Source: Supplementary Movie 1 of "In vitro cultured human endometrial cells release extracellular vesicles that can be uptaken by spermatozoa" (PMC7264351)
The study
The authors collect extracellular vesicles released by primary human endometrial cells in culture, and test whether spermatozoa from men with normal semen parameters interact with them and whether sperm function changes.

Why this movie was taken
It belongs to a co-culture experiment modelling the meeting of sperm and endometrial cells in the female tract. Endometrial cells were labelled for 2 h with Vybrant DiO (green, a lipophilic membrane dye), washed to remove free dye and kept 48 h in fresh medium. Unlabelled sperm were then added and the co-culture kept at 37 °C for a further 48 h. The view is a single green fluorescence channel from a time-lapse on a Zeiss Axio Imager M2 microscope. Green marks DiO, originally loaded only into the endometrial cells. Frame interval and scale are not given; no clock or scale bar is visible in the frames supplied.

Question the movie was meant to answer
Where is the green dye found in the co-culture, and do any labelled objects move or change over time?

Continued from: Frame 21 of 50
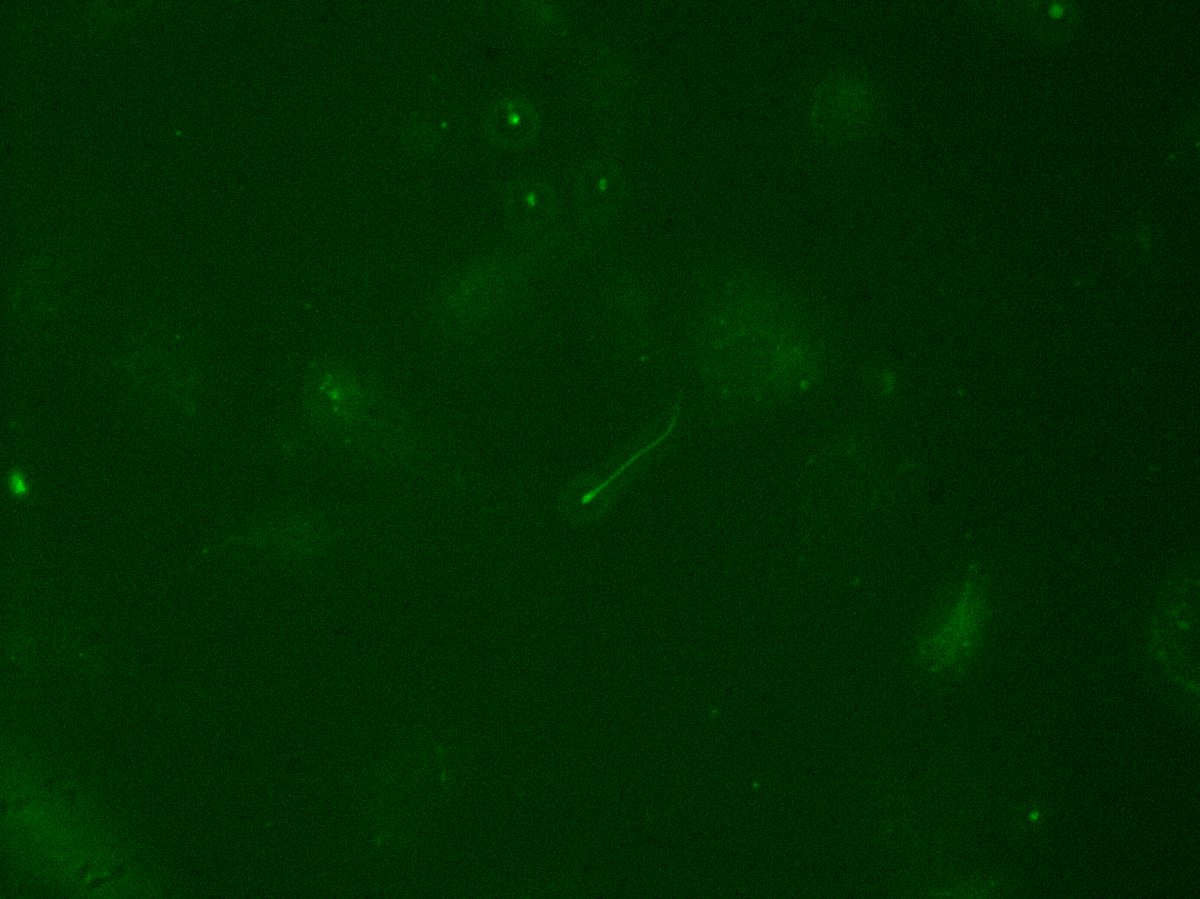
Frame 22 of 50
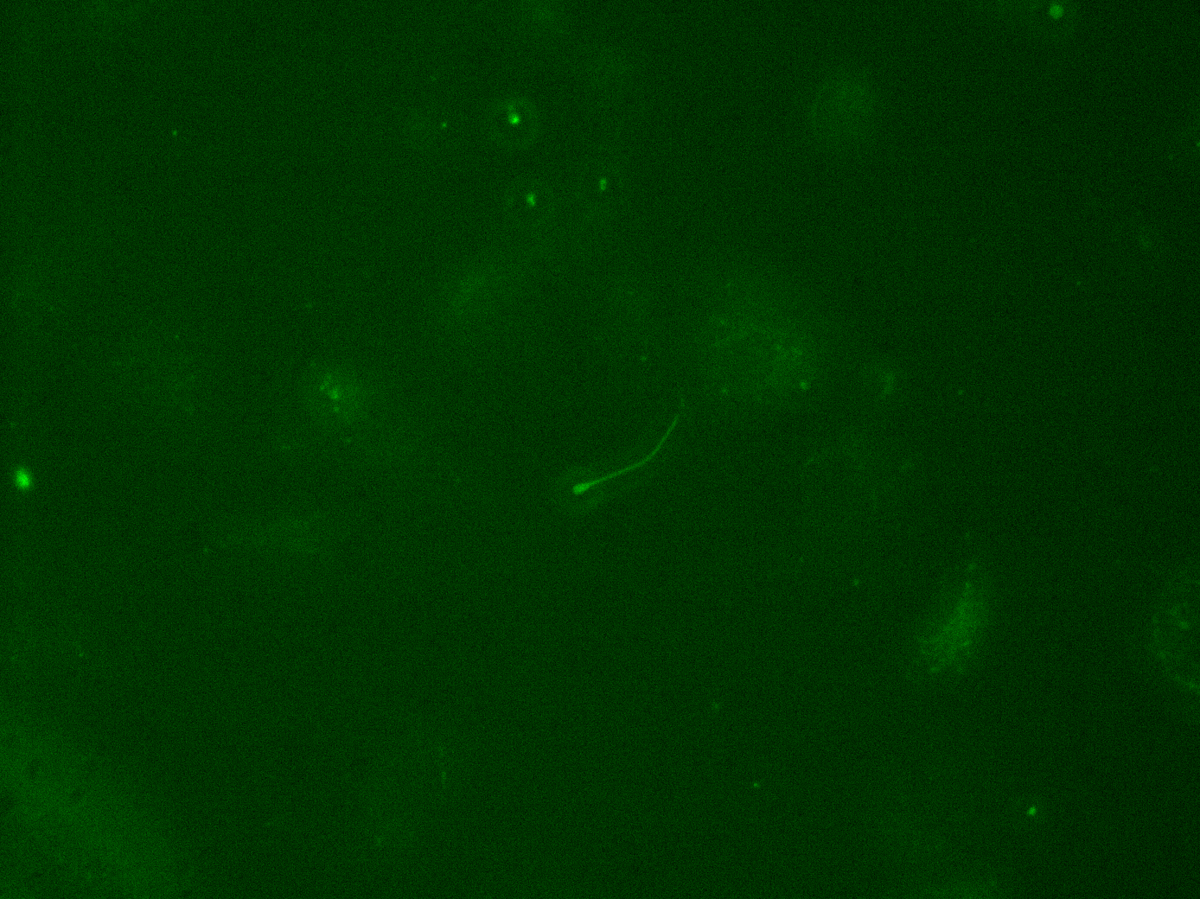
The spermatozoon probably completes close to a whole unseen beat here. The hook near its tail tip is replaced by a bend of the same sense at mid-flagellum, nearer the head. If bends travel from head to tip, this cannot be the same bend moving on. More likely the hook ran off the end and a new bend of that sense followed, so the beat is probably sampled too coarsely for step-by-step bend tracking. Backward travel along the axoneme is less likely.

The head turns by nearly 20° and shifts by less than its own length, mostly sideways, while the far tail stays near its old position. That is lateral recoil with almost no thrust, and it still allows a loose hold on the surface.

The bright body and two small particles far from it drift the same way by similar small amounts, with only a slight difference in sideways direction, which supports the weak shared flow suggested earlier. The hazy object at the edge moves further in, still too unfocused to identify. The endometrial cells and their puncta hold still, and no dye transfer is visible.

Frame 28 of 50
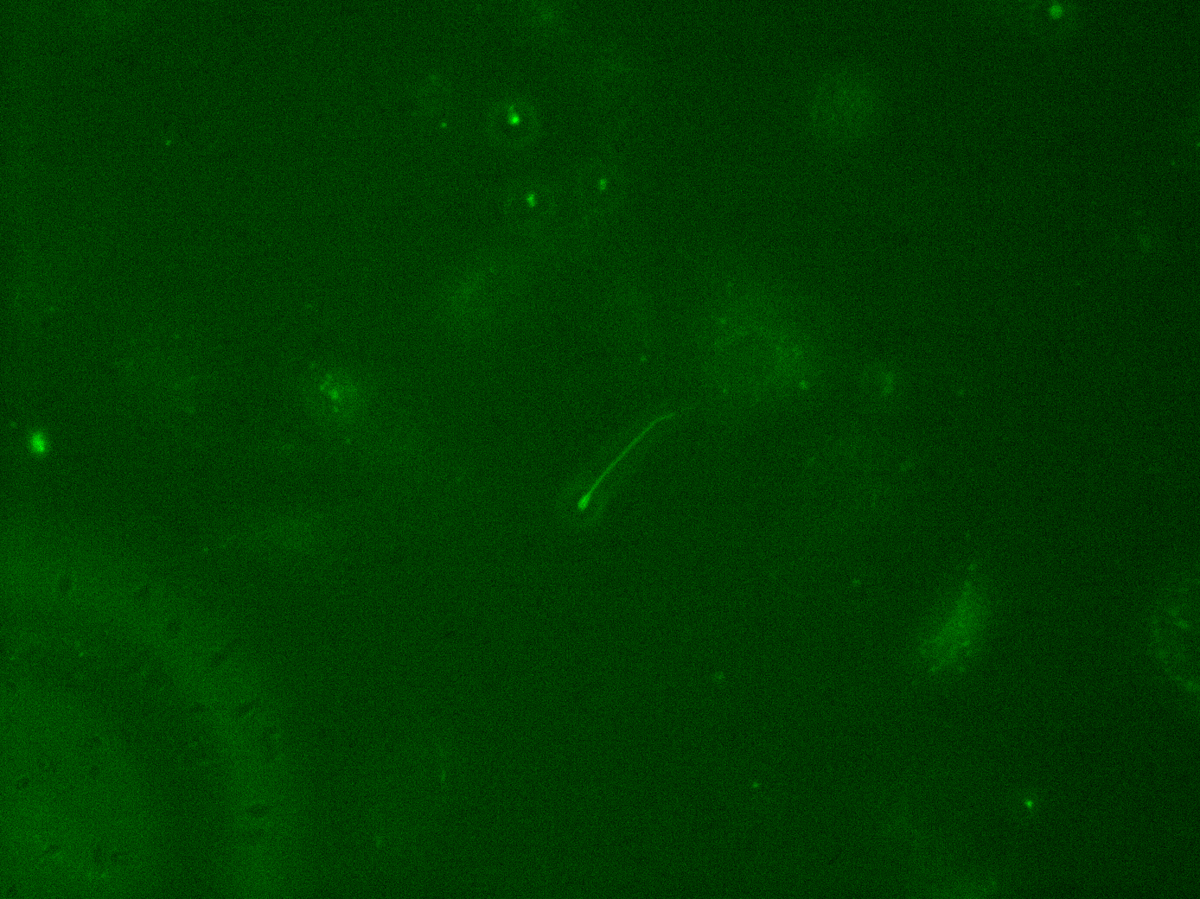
The spermatozoon goes on beating almost on the spot. Its mid-tail bend gives way to an opposite arc, an S shape, a return to the original bend sense, and finally a reversed bend that sits nearer the tip by the end. This looks like one full cycle plus a half-stroke, though coarse sampling could hide extra beats. The head swings through about 40 to 50° with these reversals, yet ends only about one head length away, mostly sideways. Repeated yaw around nearly the same place strengthens the case for a loose surface hold, while weak propulsion still fits.

The hazy object at the edge now spreads as broad concentric bands, larger than any endometrial cell. It is more likely something drifting far out of focus than a cell spreading, so its apparent size is not its true size. Dark specks within the bands could be unlabelled cells or debris in silhouette. The bright body drifts the same way more slowly. The endometrial cells and puncta stay put, with no visible dye transfer.

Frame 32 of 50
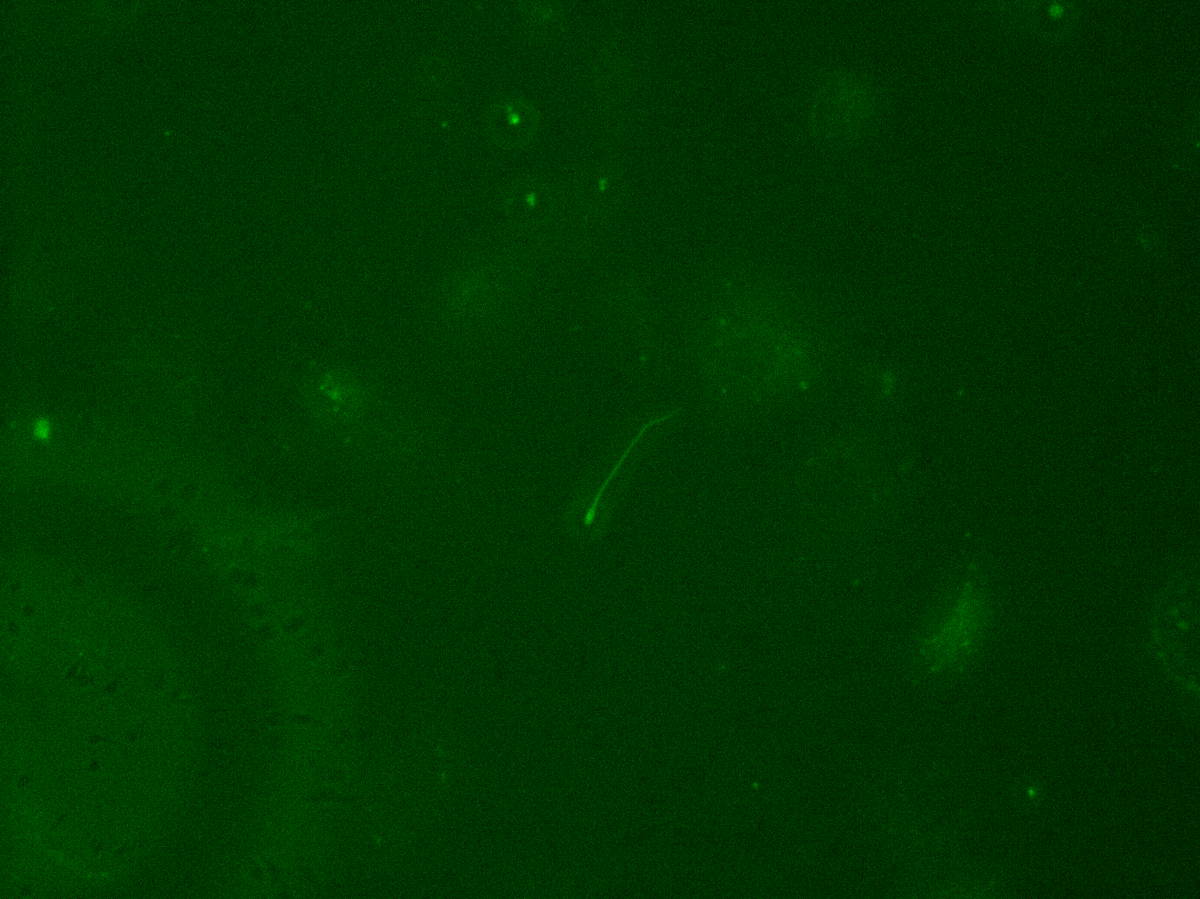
The spermatozoon completes what looks like another full beat: its distal hook straightens, the flagellum swings into a broad opposite arc, straightens again, then returns to its first sense with a clear distal bend. The axoneme therefore still has ATP and working dyneins, though extra beats could be missed. The head yaws through roughly 60° after the opposite arc. In the straight view it looks shorter and much brighter than just before or after, so it probably tilts or rolls out of plane for a moment; freely swimming human sperm are known to roll [PMC8249298]. Head and distal tail both end about one head length from where they were, in different directions, so besides reshaping and recoil the whole cell makes a small advance.

The bright body and one small particle drift alike, away from the head's shift, so weak flow does not explain that shift.

The out-of-focus object spreads further in, and several dark specks keep their places as its bands pass. These are therefore not carried with it, but stationary objects backlit by its glow. Some are near sperm-head size and could be unlabelled sperm, which would mean labelling is uneven, but debris or dirt on the optics is equally possible.

The endometrial cells hold still, with no visible dye transfer.

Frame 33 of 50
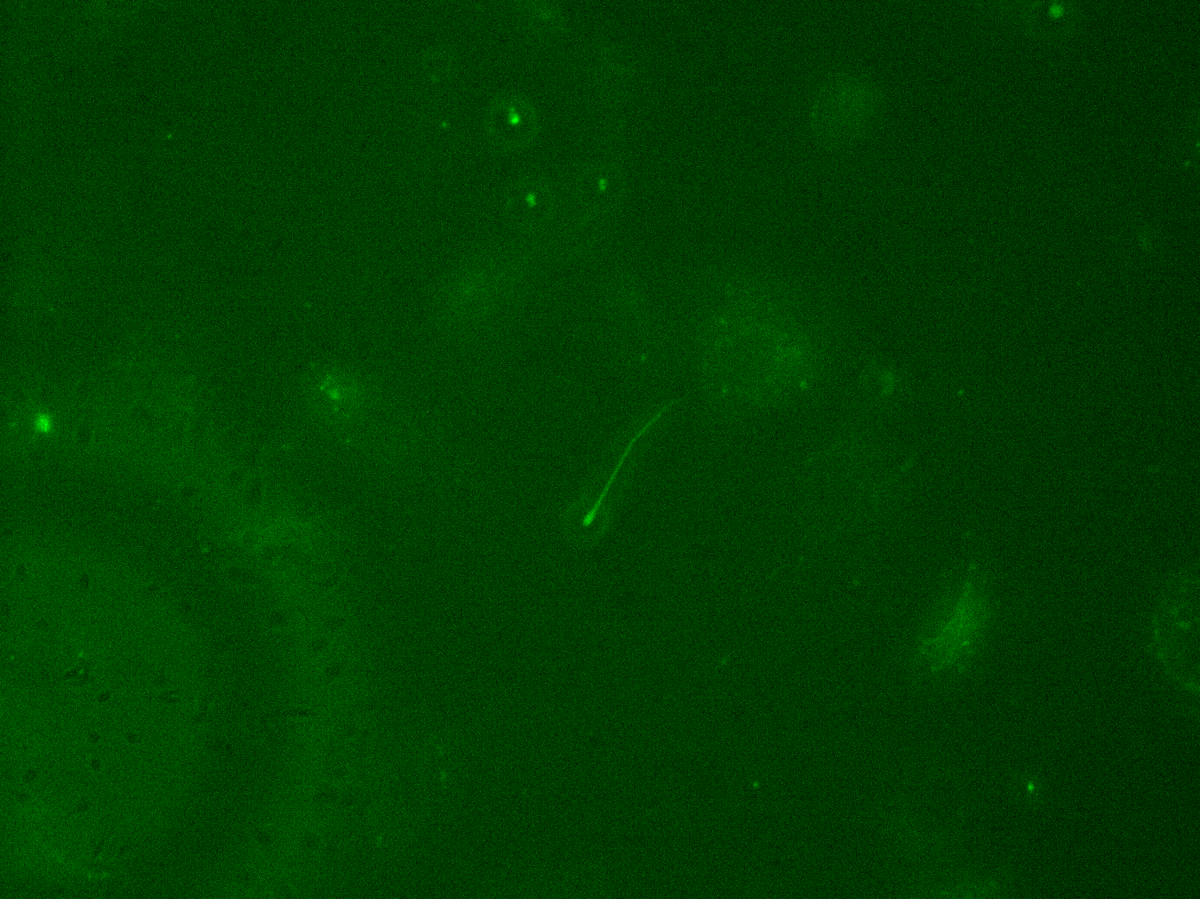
The spermatozoon keeps reshaping its flagellum without swimming. The sharp distal bend has become a gentler bend of the same sense, now closer to mid-tail and followed by a nearly straight proximal stretch. As with the hook replaced in frame 22, a bend sitting nearer the head does not fit simple travel toward the tip. Either a nearly complete beat went unsampled, or the bend partly relaxed and its curvature spread along the tail; one step cannot separate these. The head turns slightly, in line with the tail's new base, but it and the tail tip stay almost where they were, which again fits recoil around a loosely held or weakly propelled cell.

As the unfocused glow extends, more dark specks appear. More than half of the earlier ones are still at the same place, so those are stationary objects; the rest cannot be matched and may be shadows that move with the glow. The stationary ones could be debris, dirt or unlabelled sperm lying immobile, and nothing here separates these.

The endometrial cells hold still, and no dye transfer is visible.

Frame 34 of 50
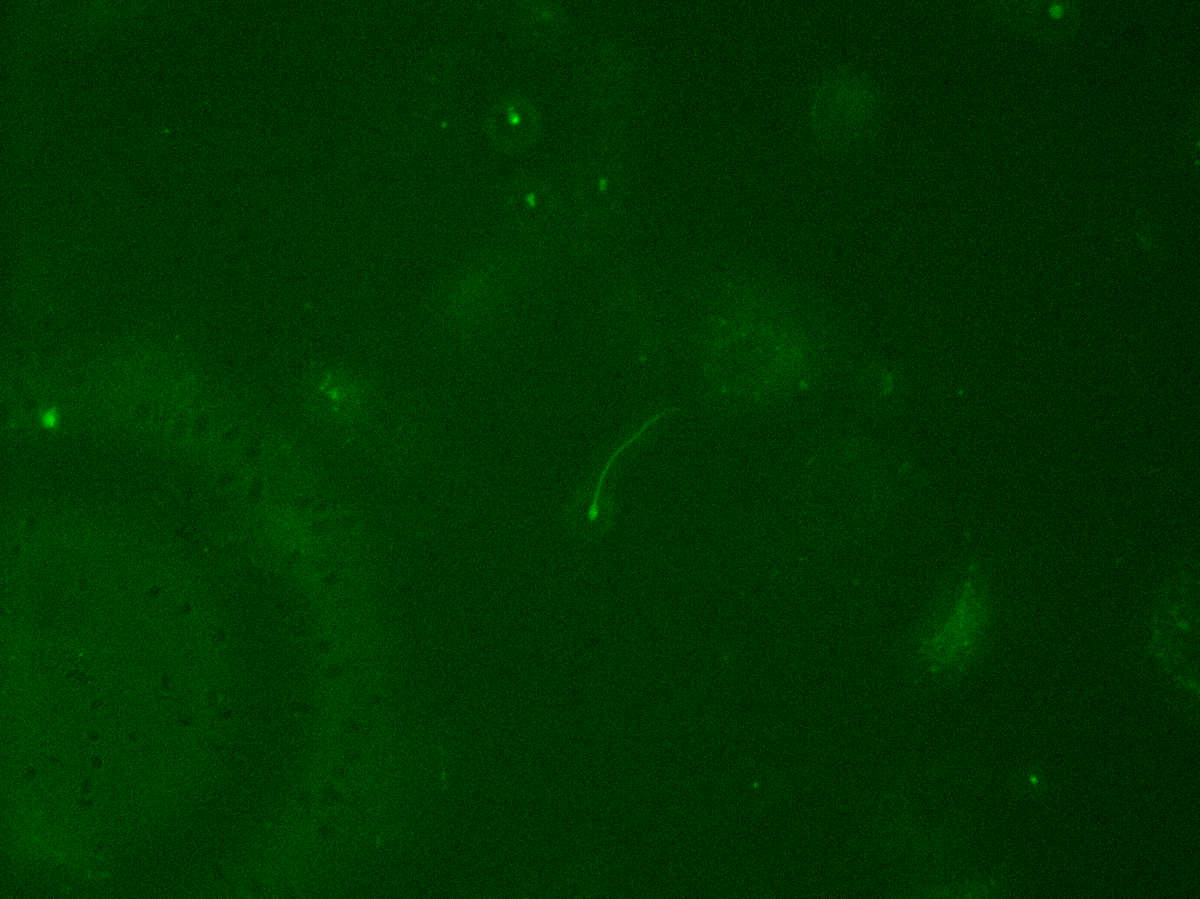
The spermatozoon extends the bend it had at mid-flagellum into the stretch nearest the head, so a nearly straight proximal tail becomes part of a long arc of the same sense, with a separate slight hook at the tip. The simplest reading is that the older bend moved toward the tip while dyneins on the same side of the axoneme bent the base. Normally the next basal bend would be opposite, so an unsampled reverse bend is also possible.

The head turns by about 20° and shifts backward, toward its own tail, by less than its length, as expected from recoil. The bright body and two small particles move roughly the same way, so unlike in frame 32, weak flow could contribute to the head's shift here.

Several dark specks keep their places while others sharpen or fade in the changing glow, which still favours debris or dirt over swimming sperm. The endometrial cells hold still, with no visible dye transfer.

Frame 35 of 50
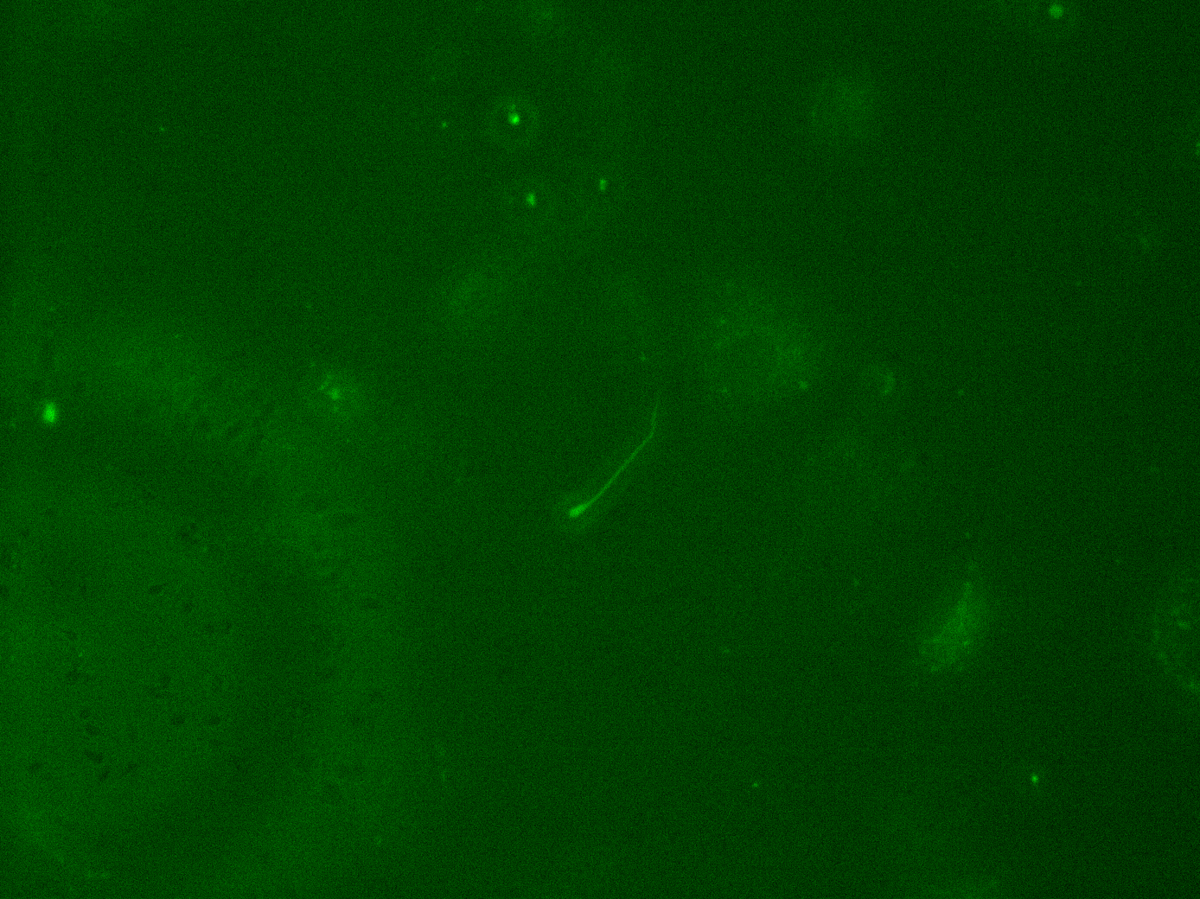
The spermatozoon reverses its flagellar bend. The long arc that ran from the head along much of the tail is replaced by a nearly straight stretch, then a sharp opposite bend about three-quarters of the way to the tip. If bends start near the head, this one must have formed and travelled most of the tail between frames, because no opposite basal bend was visible before. More than half a beat therefore probably passed unsampled, so beat order still cannot be read step by step.

The head turns by about 50° and shifts by roughly its own length, partly forward and partly sideways, while the line from head to tail tip rotates only slightly. This fits recoil with weak thrust. The bright body barely drifts, in a different direction, so shared flow is a poor explanation here. Such a shift argues against a rigid hold on the head, though a loose one could give this much.

The endometrial cells and their puncta hold still, with no visible dye transfer.

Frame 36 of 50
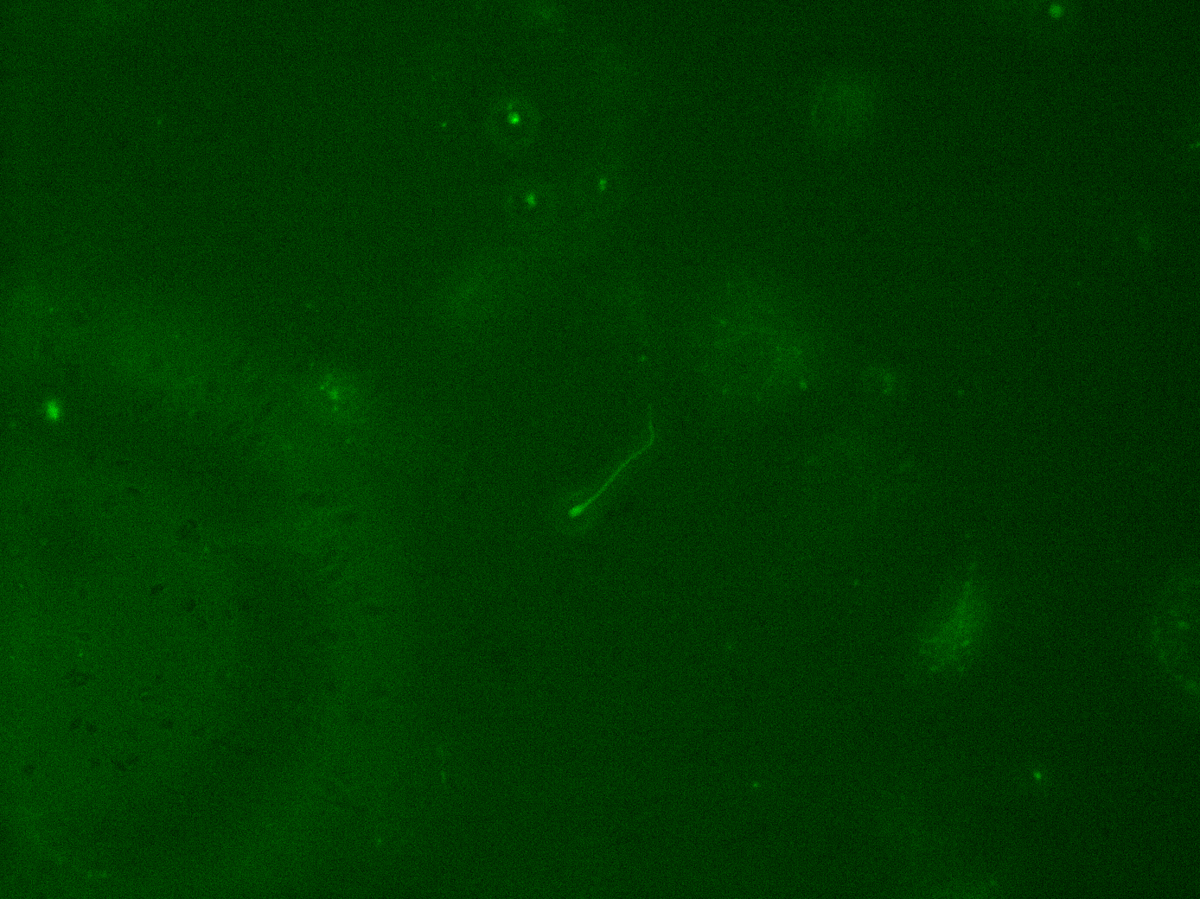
The spermatozoon keeps the same overall beat shape here. The distal bend stays about three-quarters of the way to the tip and becomes sharper, while a shallow bend of the opposite sense appears behind it, turning the nearly straight mid-tail into a mild S. Opposing bends in sequence fit dyneins on the two sides of the axoneme acting in turn. The distal bend has not moved tipward, however, so either it tightened in place or almost a whole beat passed unsampled, which would bring a new bend to the same point.

The head barely shifts or turns, and the tip moves only slightly. The bright body and at least two distant small particles drift together by a similar small amount, and the head does not follow them. That modestly favours a loose surface hold, though balanced thrust could do the same.

Several dark specks stay fixed; others seem slightly offset, perhaps shadows under the changing glow. The endometrial cells hold still, with no visible dye transfer.

